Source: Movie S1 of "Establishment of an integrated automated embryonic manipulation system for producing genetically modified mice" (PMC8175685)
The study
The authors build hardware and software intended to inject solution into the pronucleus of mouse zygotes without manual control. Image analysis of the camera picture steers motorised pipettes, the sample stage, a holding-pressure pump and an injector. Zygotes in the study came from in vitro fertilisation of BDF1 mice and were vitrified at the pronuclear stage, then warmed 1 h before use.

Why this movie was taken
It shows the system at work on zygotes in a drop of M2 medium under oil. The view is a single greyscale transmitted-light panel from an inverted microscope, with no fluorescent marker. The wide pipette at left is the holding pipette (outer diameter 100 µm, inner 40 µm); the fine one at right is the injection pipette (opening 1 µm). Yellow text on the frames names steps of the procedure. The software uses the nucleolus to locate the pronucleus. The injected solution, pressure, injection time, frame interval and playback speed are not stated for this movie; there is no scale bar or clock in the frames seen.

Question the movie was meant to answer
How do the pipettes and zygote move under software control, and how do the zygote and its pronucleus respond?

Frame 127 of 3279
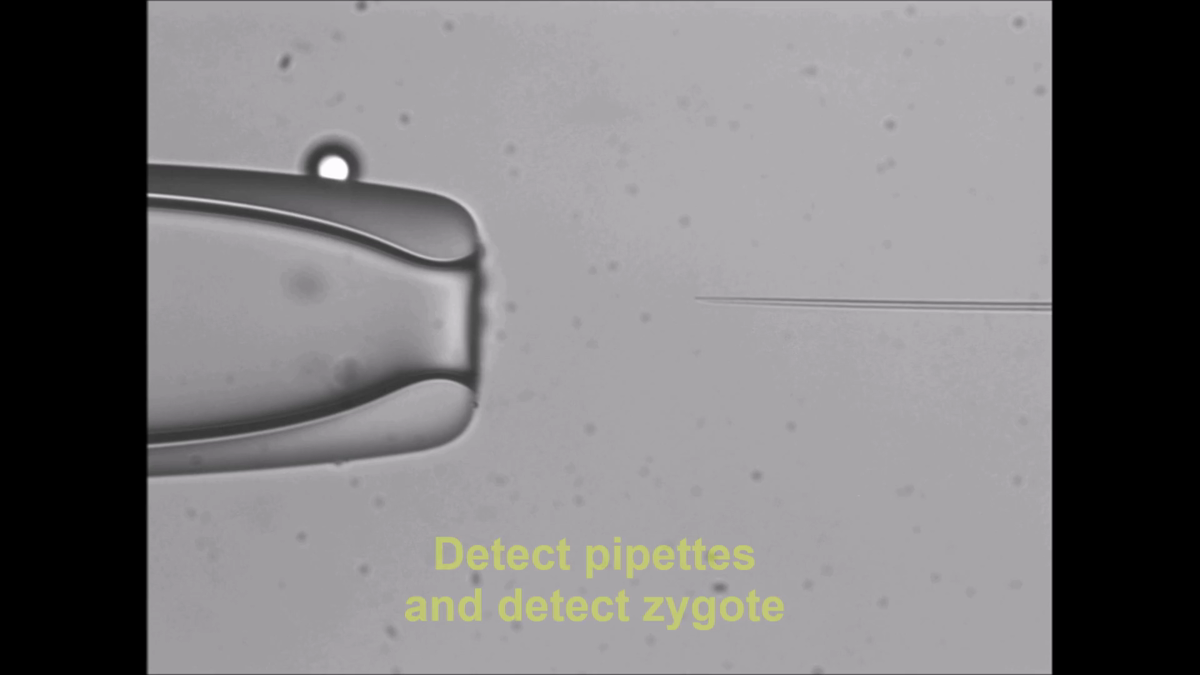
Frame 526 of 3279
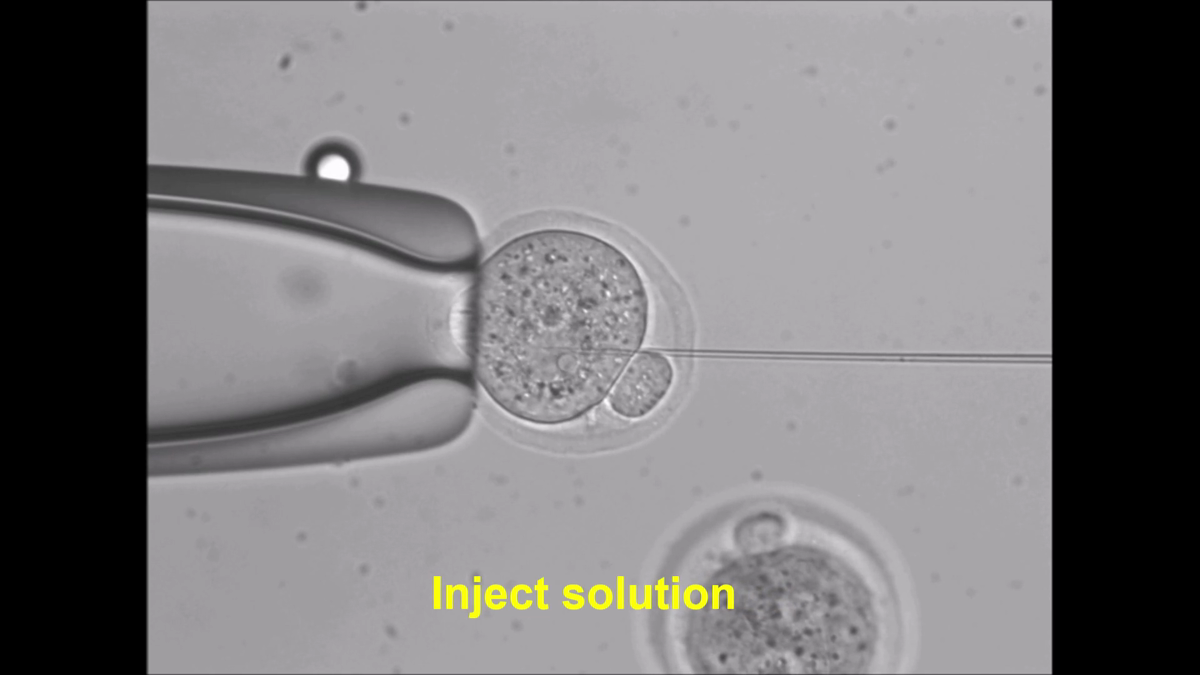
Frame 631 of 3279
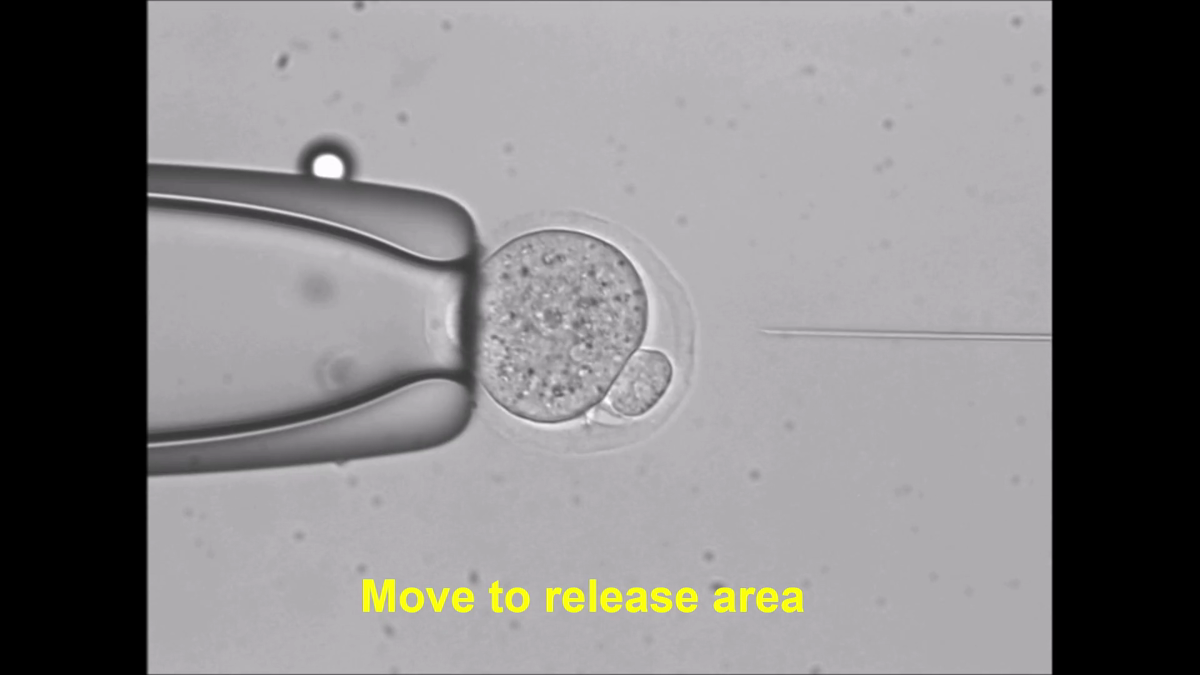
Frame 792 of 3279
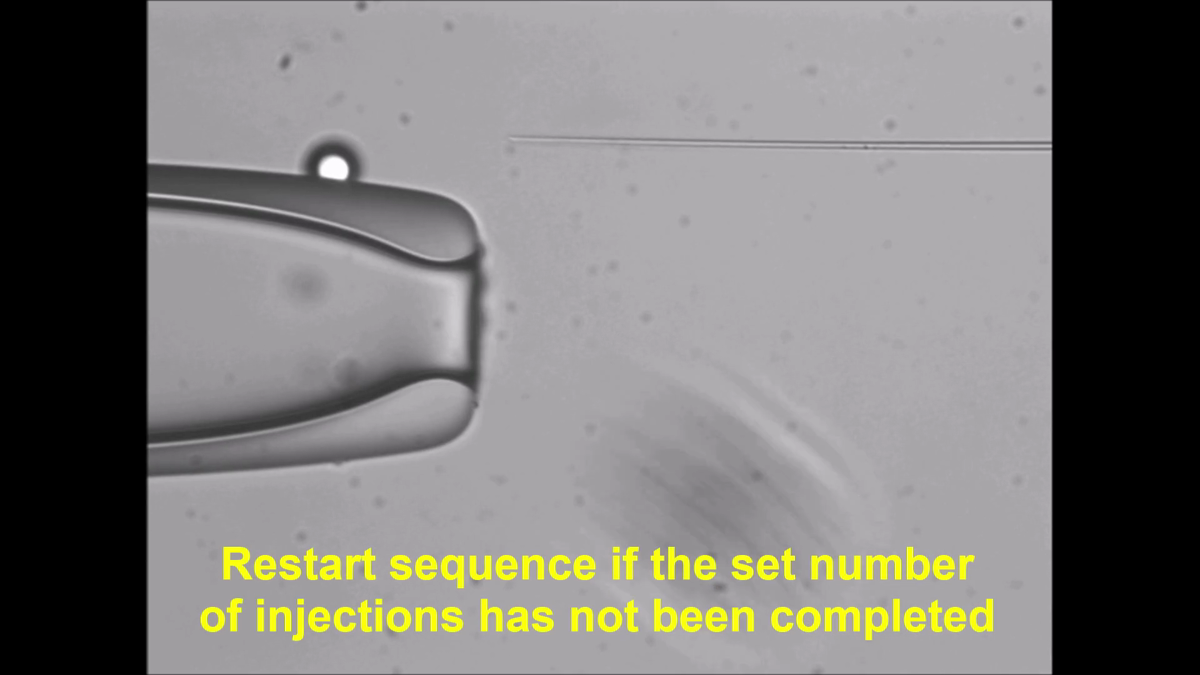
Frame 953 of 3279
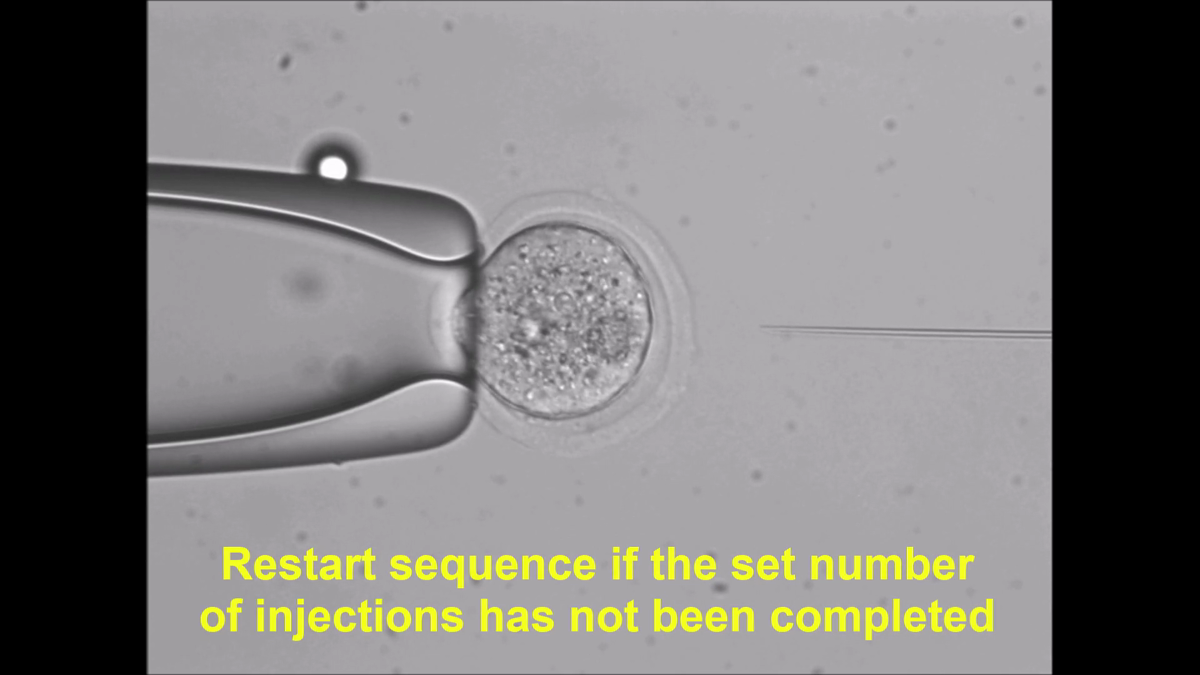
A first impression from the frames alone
Injected nucleolus travels about 9 µm while surrounding granules move less than 1 µm. The frames show the lower nucleolus pushed toward the holding pipette by the thrust. It then drifts back past its start while the needle is still, and moves again toward the polar body at withdrawal. Granules around it shift only about 0.7 µm. If the whole pronucleus had been dragged 9 µm, nearby granules should have moved by a similar amount and closed in behind it. The mismatch suggests (inference) that the nucleolus precursor body slid through fluid nucleoplasm inside a swollen pronucleus, carried by flow or stuck to the glass. A large nucleolus shift could then serve as a label-free sign of true pronuclear entry.

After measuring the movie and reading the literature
A nucleolus slides during injection in one egg
In one of two fertilised mouse eggs injected in this movie, the round nucleolus was carried about 10 micrometres in the picture while granules near it moved about 1 to 3 micrometres; in the other egg the nucleolus just moved along with its neighbours while fluid went in.

The tests that would settle the mechanism cannot be run: the movie has no envelope label, no depth information, no pressure record and no failed injection. What can be counted is two injections, and one shows a large nucleolus slide. The later clips are replays.

In the first zygote the lower nucleolus goes from (552.5,359.5) to (579,353) px, about 10 µm with a scale inferred from the pipette. An unseeded search supports the start, hold and end positions but misses the nucleolus at full thrust (469, 475) and at 565, where I rely on enlarged frames. The first reader's order of events stands: pushed toward the holding pipette, back past its start, then further at withdrawal. The early return accompanies recoil and a needle shift; about 4 µm follows while the shaft is laterally still. Axial stillness was not measured.

The granule figure needs correcting. Near the pronucleus they moved 1.5-1.7 µm by median and up to about 3 µm, not under 1 µm. The mismatch nevertheless survives a direct test. Predicting the nucleolus from its neighbours leaves 10-13 px unexplained in each moving interval, and no granule departs from its own neighbours by that much. In a still interval the residual is 1.1 px.

During the hold, granules above, below and to the right move outward, as expected for swelling; at withdrawal they move back. Sliding inside a swollen pronucleus is my preferred reading for this zygote, about 65%. A tilted or rotating pronucleus remains possible, as does an envelope dragged past slipping granules. Flow, recoil, strands and adhesion are not separated.

The second zygote goes against generalising. Its granules fan outward too, but during the hold its nucleolus follows them to within 0.4 px; only a marginal 2.4 px excess appears at withdrawal. Its fan may include shape recovery, so entry there is likely rather than proved. As a sign of entry, nucleolus movement stands at one of two, with no negative control, and is not supported.

The source paper relies on swelling, plots its size and warns of membrane adhesion. None of its seven figures or its supplement plots nucleolus travel. Nucleolus precursor bodies are known to be liquid-like and movable. What remains is a modest measurement of an expected kind, in one egg.

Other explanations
1. Pronucleus rotated or tilted, swinging an off-centre nucleolus (15-20%). For: fitted radius varies 8.5-12 px and contrast changes, so depth may change. Against: no rotation in the visible granules, but these lie outside the envelope. Not excluded.

2. Whole pronucleus dragged (10%). For: nearby granules have a net rightward motion up to about 3 µm. Against: the local field predicts 4.3 px net against 26 px observed, and the left side does not follow. Granules could slip past a dragged envelope, so it is not excluded.

3. Wrong feature followed, focus or compression (5%). For: weak contrast at 469, 475 and 565, other rings score higher; refocus at about 571. Against: the hold and end positions are found without a seed at 511-547 and 577-583, and the hold shift precedes the refocus. The matching replay tests encoding only.

4. Needle or strands pulling at withdrawal (about 40% for that step alone; compatible with the main reading). For: curved dark strands at 547-565. Against: backflow along the track predicts the same, and granules also moved inward then.

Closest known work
Nearest: PMC8175685 (source; relevant passages and all figures opened). Same: the event itself, swelling, membrane adhesion. Left as new: a measured nucleolus slide relative to granules in one zygote.

PMC6101414 (opened, passages): mouse zygote nucleolus precursor bodies are membrane-free, liquid-like, fuse, and can be microsurgically removed and injected. Differs: no tracking during pronuclear injection.

PMC9853468 (opened, passages): human pronuclear bodies migrate about 3-4 µm/h unperturbed. Differs: slow and natural.

PMC6879204 (opened, passages): human somatic nucleoli move about 0.0003 µm/s (fusing pairs) and are described as chromatin-tethered. Differs: somatic, unperturbed.

PMC10416959 (opened, passages): nuclear mechanics review, background.

PMC5380110 (opened, passages): compares injection methods; no nucleolus motion in the passages returned.

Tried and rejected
Narrow-window ring matching lost the target after 463. Patch tracking locked on background; its nucleolus tracks are not used, and zygote 2 was remeasured by circle fit. An unseeded search failed at 469, 475 and 565, so the thrust point is marked as eye-based. Texture area was confounded by refocus. The replay is not a repeat. Ten searches found no closer report; older manuals outside the open library were not reachable.

